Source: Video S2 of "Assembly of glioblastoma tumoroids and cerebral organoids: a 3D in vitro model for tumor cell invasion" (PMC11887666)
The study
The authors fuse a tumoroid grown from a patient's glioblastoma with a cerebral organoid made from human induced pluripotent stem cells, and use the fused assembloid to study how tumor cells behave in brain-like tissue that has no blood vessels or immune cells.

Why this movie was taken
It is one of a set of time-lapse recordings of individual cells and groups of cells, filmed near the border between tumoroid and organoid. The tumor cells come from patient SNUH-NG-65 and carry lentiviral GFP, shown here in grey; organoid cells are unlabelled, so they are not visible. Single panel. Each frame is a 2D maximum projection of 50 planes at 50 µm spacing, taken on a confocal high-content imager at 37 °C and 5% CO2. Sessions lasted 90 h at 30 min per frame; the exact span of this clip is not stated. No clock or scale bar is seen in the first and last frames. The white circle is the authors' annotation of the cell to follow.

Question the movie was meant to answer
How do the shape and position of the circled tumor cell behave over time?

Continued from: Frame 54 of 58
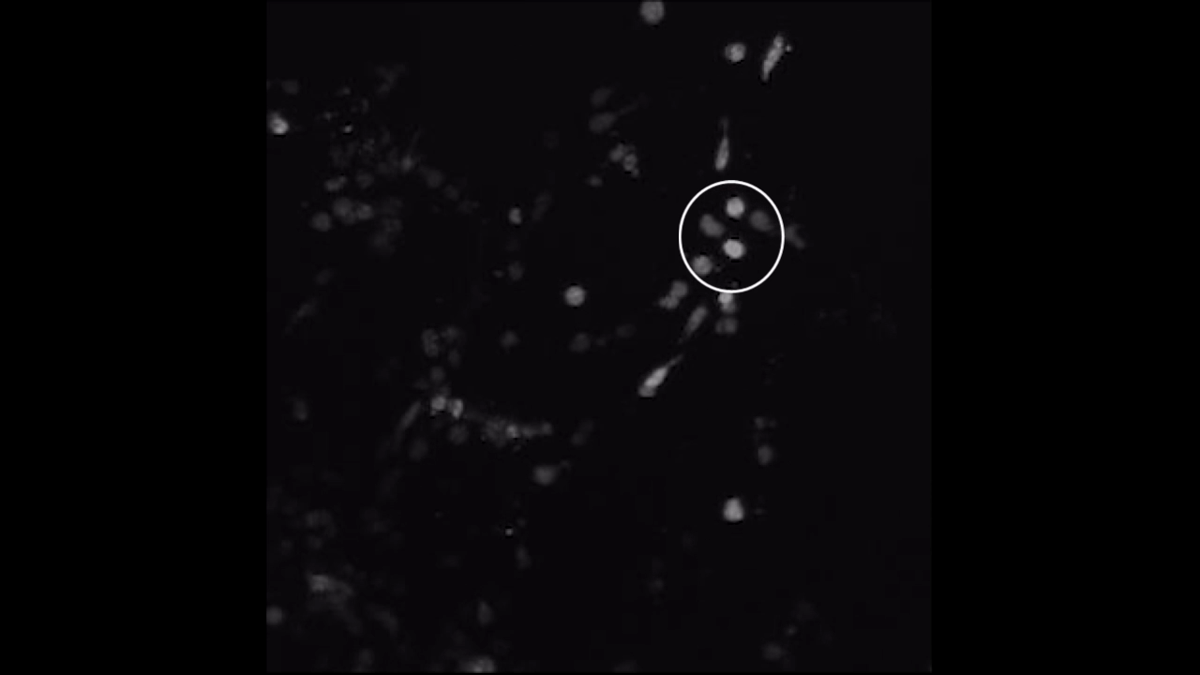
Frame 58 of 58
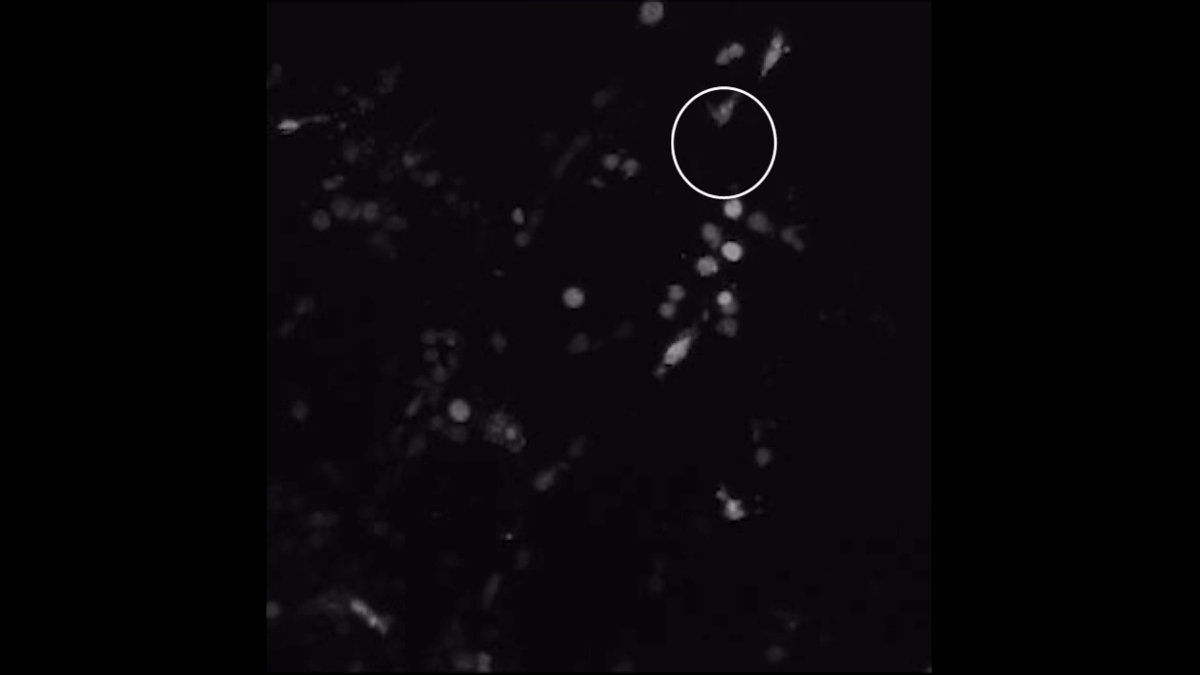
The circled glioblastoma cell has pulled its body up to where its leader tip had reached, and its front now forks into two short prongs. The authors' marker had moved onto the spindle beyond the group, supporting my identification. Its rear advanced about one and a half times as far as its front, so the cell shortened again, probably by myosin II-driven rear retraction. The fork suggests that actin is building two competing protrusions as the cell samples routes; an overlapping cell could mimic it, and no choice is visible before the movie ends.

The follower also advanced, its body thickening behind its leader. The fainter spindle ahead of it has disappeared, perhaps by moving away or coming to overlap it. The round cell just ahead of the circled cell again shows two touching bodies, as it did before appearing single. This fits two cells moving over each other or one changing its lobes at least as well as a new division. A cell far to its side grew a long process.

Overall, the circled cell stays motile and largely spindle-shaped. It advances in extension-contraction strides, slows while crossing the group, and steers past tumor cells that mostly stay put.

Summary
GFP-labelled glioblastoma cells invade unseen neural tissue singly. They push out a thin leader, bring the body into it and then release the rear. Modelling and imaging of glioma elsewhere describe the same elongation-retraction cycle, with myosin II squeezing the nucleus forward (PMC5293275); neither actin nor myosin is labelled here. The circled cell began as a slender spindle (frame 1), completed one stride by frame 14 and had extended into another by 18. It steered toward a group of round tumor cells by 29, threaded between them around 33–41, and became compact among them at 45. It had very probably emerged beyond them by 51–54, and by 58 its front was forked. Meanwhile a second cell followed part of its route, reversed, then advanced again, while many round cells stayed nearly in place and a few probably divided. The 58 frames hold only 18 different images, each shown three or four times except the last. If these are consecutive recordings at the stated 30 min, the clip spans about 8.5 h, not 28.5 h; if images were skipped, it is longer.

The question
The movie answers the question well for shape and route, less so for speed. The cell ends roughly seven starting body lengths from its origin along a nearly straight path with modest turns. It changes position or shape in nearly every new image; the stillness between steps is repeated display. It slows in the group, where its rear holds for two recorded steps (34–41) and its body barely shifts between 44 and 48. Its shape cycles between a long, thin spindle (frame 18) and a shorter, thick-backed wedge (frame 29), becomes compact within the group (45) and ends short and forked (58). Between 45 and 51 crowding partly hides the cell, so its identity there rests on position and the authors' marker. The missing scale, uncertain timing and flattened depth prevent reliable speeds, and molecular causes and guidance cues are not shown.

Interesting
1. Routes are reused. A second tumor cell reaches, by frame 58, nearly the place the circled cell held at 29, despite reversing in between. A bent cell travels away from its corner, rounds into a ball (31), and a spindle then returns along that path to the same corner by 41; it is very likely the same cell. This could mean a physical track, a tissue boundary or a persistent local cue. I am moderately sure of the shared routes, but not of their cause. Labelling matrix and neurites, or ablating the leading cell, could separate these.

2. Migrating spindles coexist with round cells that stay put. One near the group splits at 51 into two bodies that persist to the end, which is probably a division; another alternates between one and two outlines, so pairing alone is weak evidence. Cells may switch between invasion and proliferation, or do both: in other glioblastoma–organoid assembloids a highly migratory population is in G2/M (PMC13059114). Coexistence is fairly certain, switching unproven. A nuclear marker with a cell-cycle reporter and lineage tracking would test this.

3. One cell repeatedly extends and withdraws a process without moving its body (extended at 29, compact at 45). It may be unable to secure adhesion or pass its nucleus through a gap. The behaviour is fairly clear, its cause speculative. Imaging adhesions and the nucleus in 3D while perturbing integrins or myosin II would help.

